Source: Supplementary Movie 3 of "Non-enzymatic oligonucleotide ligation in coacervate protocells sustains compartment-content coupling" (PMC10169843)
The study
The authors make membrane-free droplets (coacervates) as model protocells by mixing a short self-complementary DNA, 12 bases long, with azoTAB, a positively charged azobenzene that UV light switches from its trans to its cis form and blue light partly switches back. They study chemical joining (ligation) of the DNA strands without enzymes, using the coupling agent EDC. No living cells are present.

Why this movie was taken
It is part of the work on reacting droplets put through light cycles. The DNA carries a 3' phosphate so that strands can be joined. The sample was prepared with 200 mM NaCl and 80 mM EDC and had reacted for 24 h (dark 0-4 h, UV 4-8 h, blue 8-24 h). It is filmed as the next UV period (365 nm) begins; the exact frame of UV onset is not stated. Single-panel, greyscale optical microscopy; grey levels are not a fluorescent marker. Played at real-time speed, 5 frames per second, about 7 s; clock in seconds is printed. Scale bar 20 µm.

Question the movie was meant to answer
What, if anything, happens to the droplets and to their interior when they are exposed to UV light after 24 h of reaction?

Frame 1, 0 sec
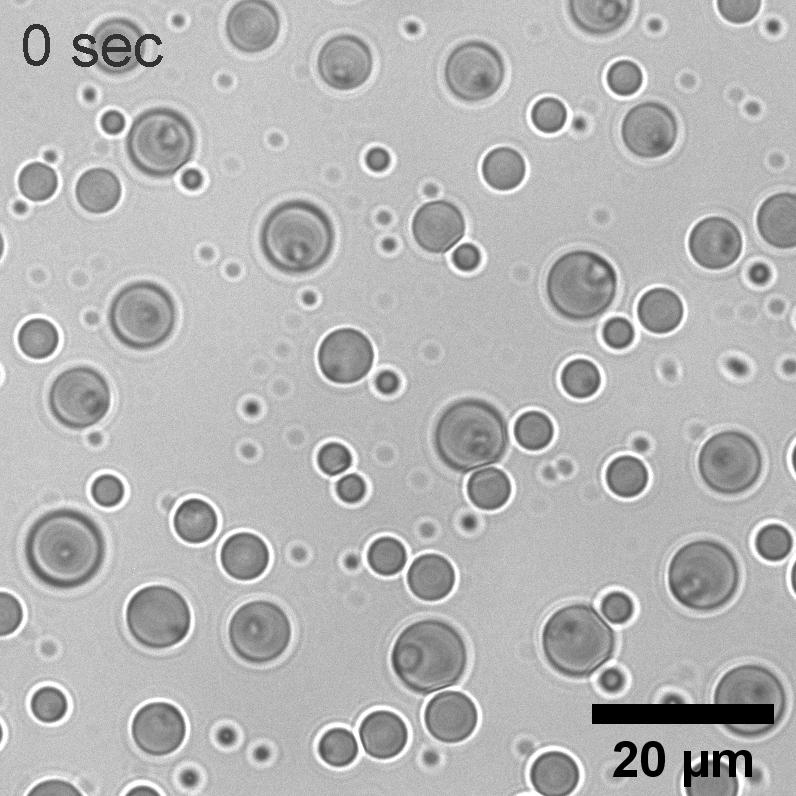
The droplets here are protocell models with no membrane: short DNA duplexes, negatively charged, condense with positively charged azoTAB into a dense liquid in equilibrium with the dilute solution around it. Trans-azoTAB, with its more hydrophobic tail, holds DNA well. UV makes the more polar cis form, which generally binds DNA more weakly and favours dissolution, and blue light partly restores trans. Meanwhile EDC activates the 3' phosphate so that it can bond to the next strand, and longer DNA, with more charges per chain, should hold the surfactant more cooperatively. The coming UV therefore tests whether droplets that have reacted for 24 h dissolve, persist or reorganise inside.

At this moment the condensed phase is intact, as expected after the long blue period. The droplets, up to about 9 µm across, have round outlines, so surface tension shapes them as liquids. Several touching neighbours remain separate, with flattened-looking contacts, though overlapping diffraction fringes may exaggerate the flattening. Many larger droplets already contain small, often off-centre inclusions, the clearest about 3 µm across, while most smaller ones look uniform. The movie's legend describes these as multiphase droplets, liquid-crystal (LC) domains inside an isotropic liquid (ISO), so the inclusions are most likely LC domains in which DNA duplexes are aligned. This unpolarised view cannot show the alignment itself. In the authors' movie of azoTAB droplets with unmodified DNA, most droplets lack such inclusions, which fits their being products of the reaction. Nothing yet shows a UV response.

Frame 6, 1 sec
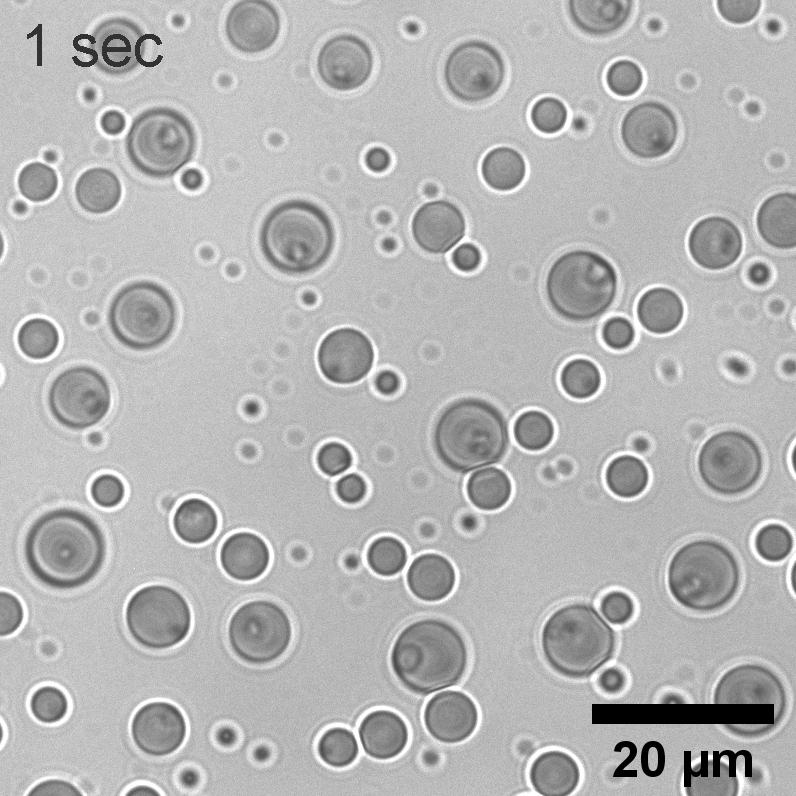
The droplets did not visibly respond over this second. They keep their sizes, outlines and contrast against the surrounding solution, so there is no sign of net dissolution. The field also keeps the same brightness, whereas in the authors' movie of unreacted droplets it darkens sharply as the UV response starts, so UV has probably not yet begun.

The stillness does say something about the material. The micron-scale inclusions stay at the same off-centre sites, with only slight changes in their contrast, whereas a free particle of that size in water would wander by a good fraction of its own diameter in a second. The droplet interior is therefore probably much more viscous than water, or the inclusions rest against the droplet surface. Touching neighbours also remain unfused, but one second is too short to show whether anything beyond slow film drainage keeps them apart. This interval serves as a baseline for judging any later change inside the droplets.

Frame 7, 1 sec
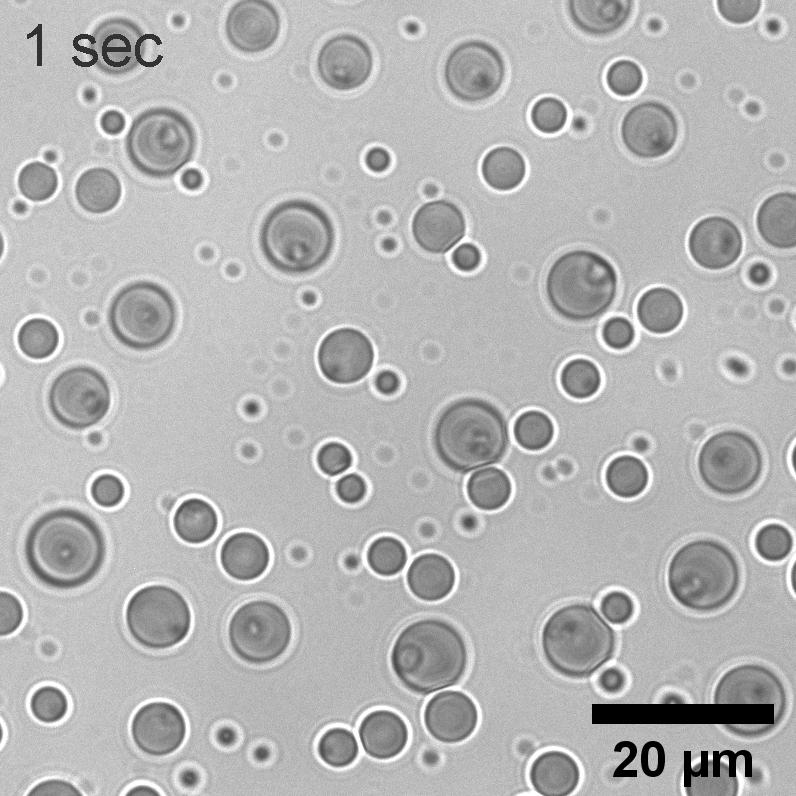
The droplets remain in their resting state over this sub-second step. Their outlines, sizes, inclusions and contrast all persist, and touching pairs stay separate, so there is still no evidence that cis-azoTAB has built up enough to loosen its hold on the DNA.

Many micron-scale droplets in the surrounding dilute phase also keep their positions, although free ones this small in a water-like solution should jitter visibly. They are probably resting on or adhering to the chamber surface. This weakens my earlier inference that the inclusions sit still because the droplet interior is viscous: stillness could equally come from pinning at the droplet boundary or at the supporting surface. Whether the inclusions move, grow or merge once the DNA–azoTAB balance shifts would be a better test of how fluid the interior is.

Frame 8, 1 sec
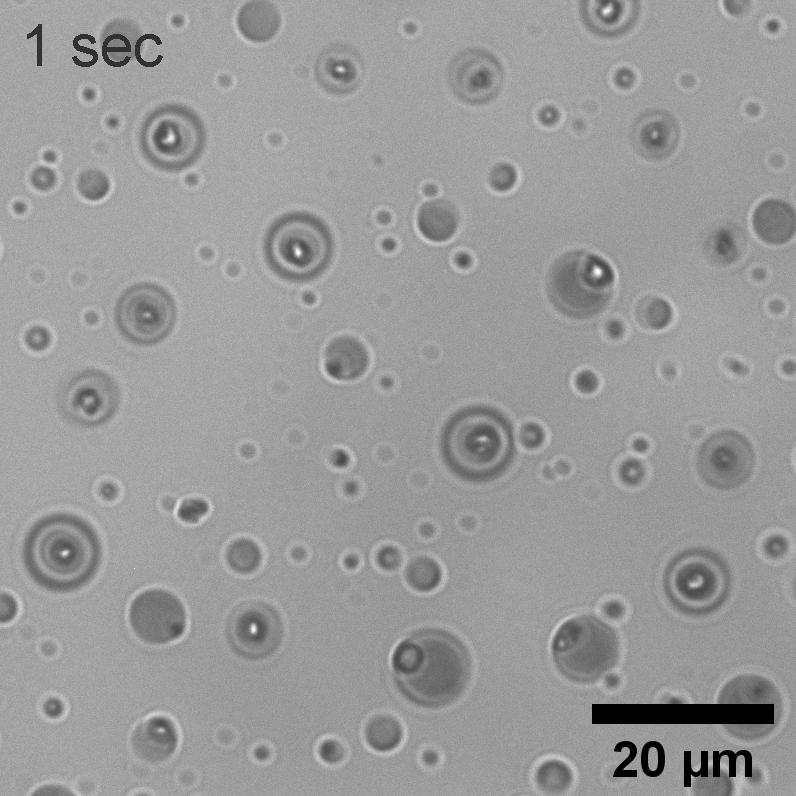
The isotropic phase has abruptly destabilised within a fifth of a second, because UV has almost certainly begun and is converting trans-azoTAB to the weaker-binding cis form. The whole field darkens at the same moment, as it does in the authors' unreacted sample when its droplets start to dissolve. Small and mid-sized droplets shrink sharply, those of about 5 µm to 3-4 µm, while the largest mostly keep their outer diameters but lose their crisp rims. Their outer material is probably becoming more dilute and closer in refractive index to the surrounding solution. Tiny neighbouring droplets keep their places and outlines, so a focus shift alone is unlikely.

The droplets are not changing uniformly: strong inclusions now stand out, most at the earlier inclusion sites, and some also appear in droplets that had looked uniform. The LC domains, probably rich in ligated DNA, seem to hold their azoTAB while the ISO liquid around them loses it. Inclusions in the previously uniform droplets may be small domains that were hidden, or newly demixed material.

At two contacts the smaller partner has vanished, leaving no remnant, while the larger droplet has moved toward its place and grown by about half a micron. Isolated droplets as large as the lost partners still leave 3-4 µm bodies, so fusion is the best reading: softened ISO phases merge where films had kept them apart. Elsewhere, touching droplets have simply shrunk apart.

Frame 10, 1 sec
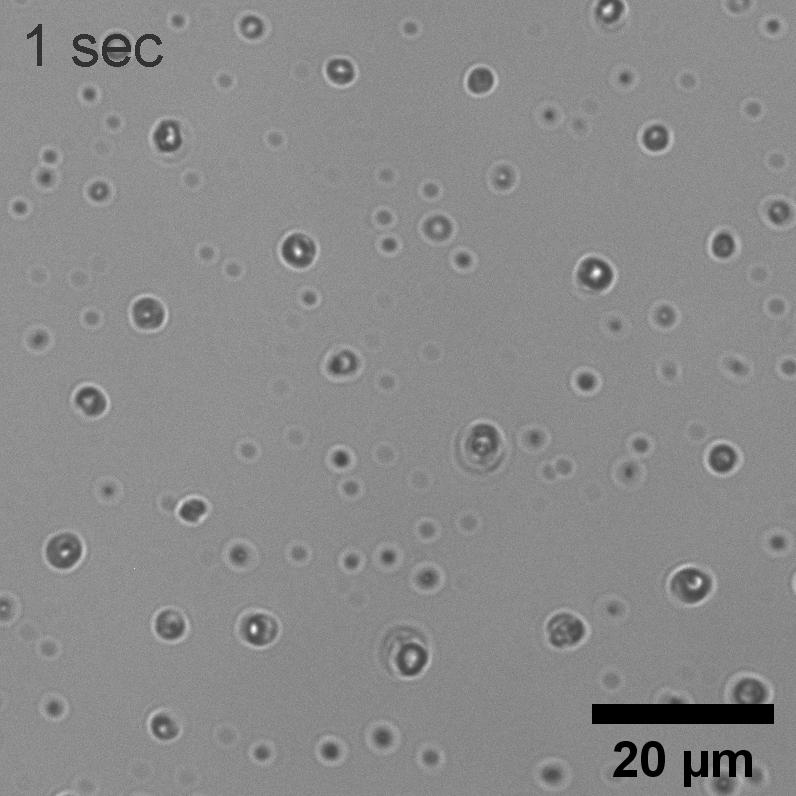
The larger droplets lose most of their outer ISO phase in well under a second, while a denser core survives. Typical large droplets go from about 7 µm before the response to 3-4 µm across, roughly 90% of their volume if nearly spherical, and most of the loss comes early. The cores sit where the inclusions were, some still trailing a faint partial shell. A water-like vacuole should have opened into the solution as its host dissolved, so this supports reading the inclusions as the LC domains, set free as the liquid around them goes. In the authors' unreacted azoTAB droplets, UV removes essentially everything within about half a second, so survival probably depends on what the reaction made. Probably cis-azoTAB releases short strands, while longer, ligated DNA still holds surfactant, but the images cannot show strand length.

The remnants can still flow: some elongated or lumpy ones become rounder, while others stay irregular. Mottling shows that several are not yet uniform. Their bright centres may be light focused by a dense body rather than trapped fluid. Many tiny droplets barely change further, perhaps because they already hold resistant material. One large droplet retracts from two touching neighbours, leaving both behind, so dissolution rather than fusion separates that group.

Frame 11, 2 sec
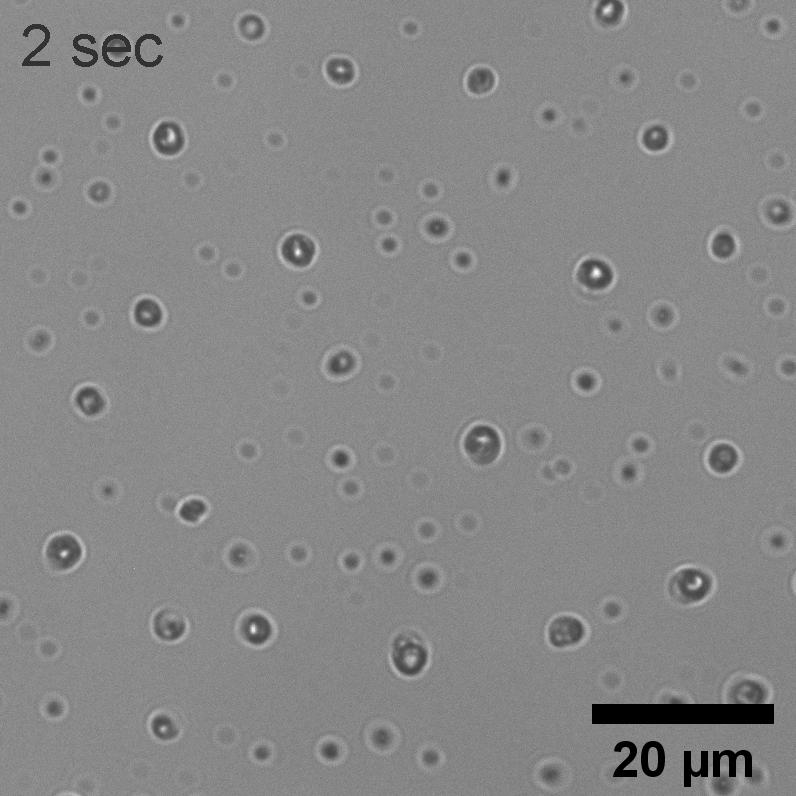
The droplets are finishing the shedding of their UV-sensitive phase, and the resistant phase is left to pull itself together. The two large droplets that lagged, still ringed by a faint shell a moment ago, have now lost it. One core fills out to a nearly round body about 4 µm across; the other carries a mottled cap that probably consists of shell material not yet merged or dissolved. Several smaller droplets follow the same course, their pale, ring-like profiles collapsing to compact dark remnants, while an elongated remnant elsewhere rounds up, so surface tension still drives flow.

Most other remnants hold their size, so the fast loss is giving way to a slower phase, consistent with resistant, probably longer-strand DNA still binding azoTAB. They are not at rest, however: a few now show a paler crescent or lobe beside the dense part. This could be further demixing as cis-azoTAB accumulates, or swelling at the edge; a slight tilt or defocus cannot be excluded.

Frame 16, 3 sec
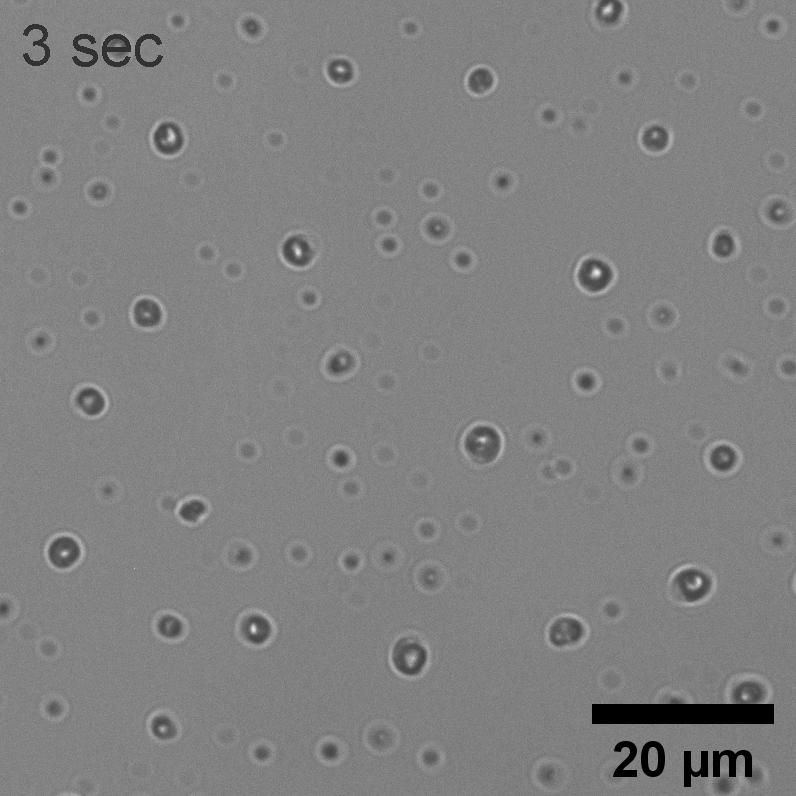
The system is clearing its last UV-sensitive material while the resistant cores consolidate. The capped core loses the mottled part of its cap early and becomes rounder, but keeps a thin pale rim on that side; the rest either merged or dissolved. A pale-shelled droplet near it collapses to a compact remnant. Some cores that showed a pale crescent or lobe lose it and tighten, which favours my demixing reading over swelling at the edge, although other cores now show a faint new arc.

Some small droplets respond only now, one by one. Several that were compact and dense turn pale and ring-like while keeping almost the same outer size, and a few that were already pale become compact. The change lies mainly in the droplet centre, so the paling droplets may be opening a dilute vacuole or demixing inside rather than shedding a shell. Neighbours that stay constant argue against focus drift of the whole field. This weakens my idea that all tiny droplets were already rich in resistant phase. Droplet composition probably sets how much cis-azoTAB each tolerates.

Bright spots persist in several large cores. They may be light focused by the dense LC domain, or structure within it that is slow to rearrange.

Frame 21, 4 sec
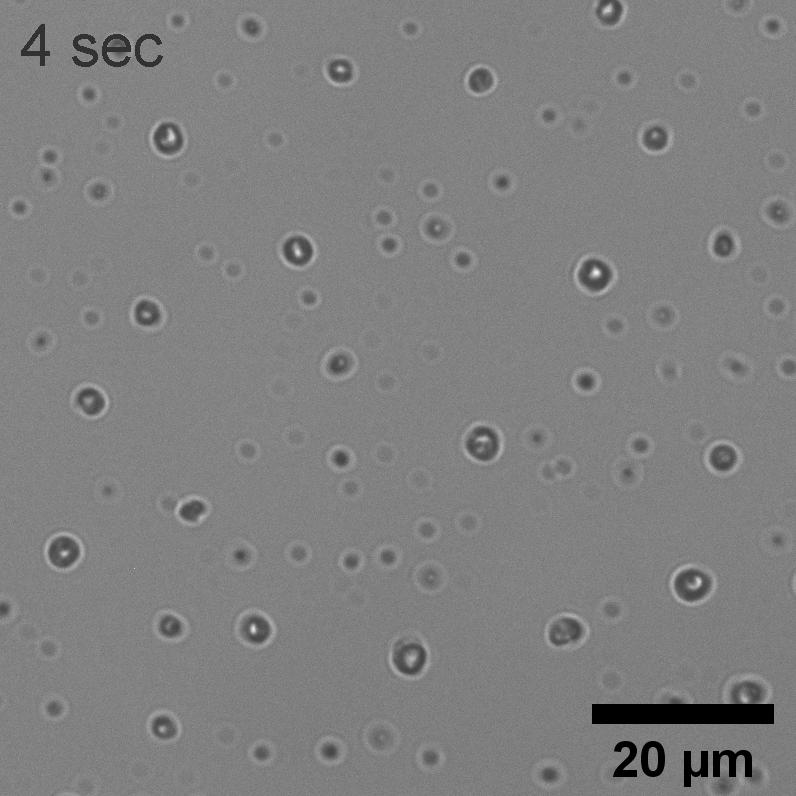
The droplets are nearing the end of their fast response: the last shells clear and the resistant cores settle. The core that had a faint new arc loses it and becomes nearly round. Two other large cores likewise lose pale edge material within the second. This supports transient demixing, with a UV-sensitive phase appearing at the rim and then dissolving or merging back.

A few small droplets that were pale or ring-like become more compact at different moments, while none now turns clearly paler, so paling has stopped as a new event. Other similar pale droplets do not yet change. Most other remnants hold their size, so the surviving phase, probably rich in ligated DNA, tolerates the cis-azoTAB level reached so far.

Relaxation is uneven. A notched core and a lumpy, mottled one barely round up while similar-sized neighbours are smooth. Perhaps they are more viscous, pinned to the surface, or still hold two phases. In other DNA condensates, LC order slows the DNA strands dramatically (PMC13034049), so stiff LC domains would fit. Bright spots also persist, often inside smooth, round cores, so focusing of light by the dense core is as likely as trapped fluid.

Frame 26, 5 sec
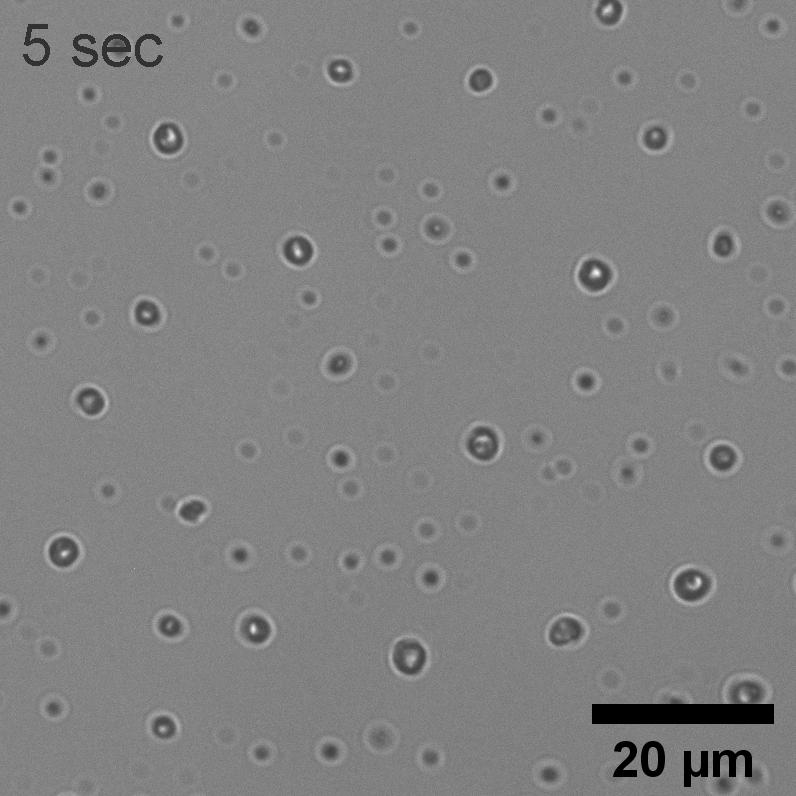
The system has almost settled, and what remains is a few stragglers plus slow relaxation of the resistant cores. One small droplet that had stayed pale and ring-like turns compact and dense within a few tenths of a second, then holds its size. The same droplet was dense at 2 sec before it paled, so it has gone through a full cycle. Its dark outer edge shrinks by only about a fifth while its pale centre fills in, so a vacuole or dilute core that closed, or was expelled, fits better than loss of an outer shell. A few other small droplets also begin to darken, more gradually, and none pales. Some still remain ring-like.

The larger cores now change mainly in shape and texture. The one that still had a pale cap at its edge loses it and becomes rounder, either by dissolving or by reabsorbing that material. The lumpy, mottled core slowly smooths toward an oval, so it can flow, but slowly, rather than being arrested as its earlier stillness might have suggested. The notched core hardly changes and may be pinned or more viscous.

Most remnants hold their size, and bright spots persist, consistent with a dense phase, probably rich in ligated DNA, that tolerates the present cis-azoTAB level.

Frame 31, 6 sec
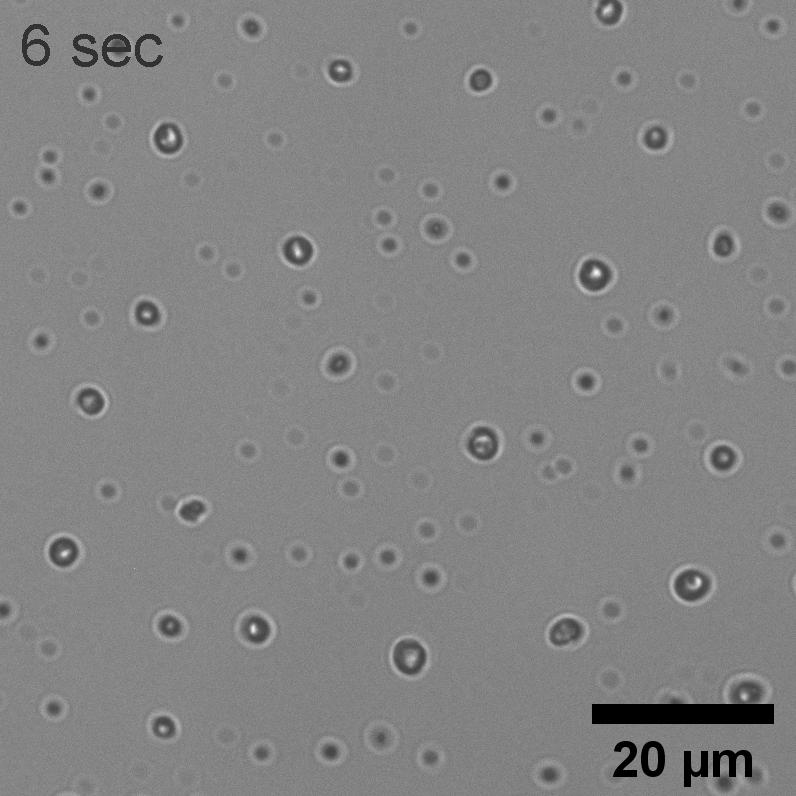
The system has reached a near-plateau: the surviving dense phase keeps its volume, with almost no further net loss over this second. The larger cores hold their diameters, about 3-4 µm, and their bright spots, as expected if cis-azoTAB is nearing its photostationary level and the LC domains, probably enriched in ligated strands, still bind enough surfactant to stay condensed. UV has therefore partly dissolved these droplets rather than eliminating them. Unreacted azoTAB/DNA droplets, filmed by the authors in another movie, vanish completely, which points to the reaction as the source of survival, although that sample's salt and EDC content are not stated.

Several pale, ring-like small droplets now fill in and become dark and compact, each over about a second and not all together, while others stay pale. None goes the other way. This is a clear continuation of the late recovery of dense interiors, perhaps as vacuoles close or dilute material leaves.

The oval, mottled core and the notched core barely relax further, so the smoothing I described has slowed markedly. Bright spots also persist in large cores, including a hook-shaped one. Such shapes may reflect light focused through an irregular dense domain, or internal structure that rearranges far more slowly than the original shells dissolved.

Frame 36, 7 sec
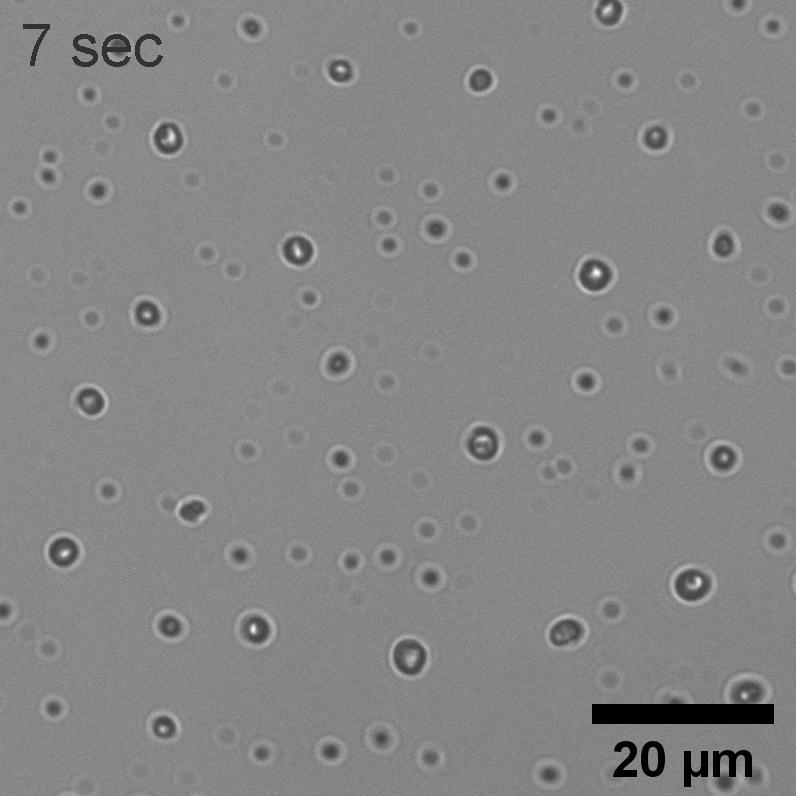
The surviving dense phase holds steady, so the plateau continues to the end of the movie. The larger cores keep their diameters, positions and bright spots, and no new shells or losses appear. The last strongly ring-like small droplets finish filling in to dense, compact bodies, while some faint ones stay pale. Nearly all droplets also gain a little contrast as the field brightens slightly, so a slight darkening alone should not be read as regained material. The oval, mottled core smooths a little more, and the notched core still barely relaxes.

UV therefore split the droplets into an ISO phase that dissolved mostly within about a second and LC cores that persist for at least several seconds. Droplets that shrank from about 7 µm to just over 3 µm lost roughly 90-95% of their volume, if nearly spherical, so the resistant phase is a small minority in them. Enrichment in longer, ligated DNA remains the likely explanation, and the full dissolution of unreacted azoTAB/DNA droplets in the authors' other movie supports it, but strand-length analysis of the cores would be needed. This movie cannot show whether longer UV would dissolve the cores. In the authors' 28 h sample, blue light does regrow ISO liquid around such cores.

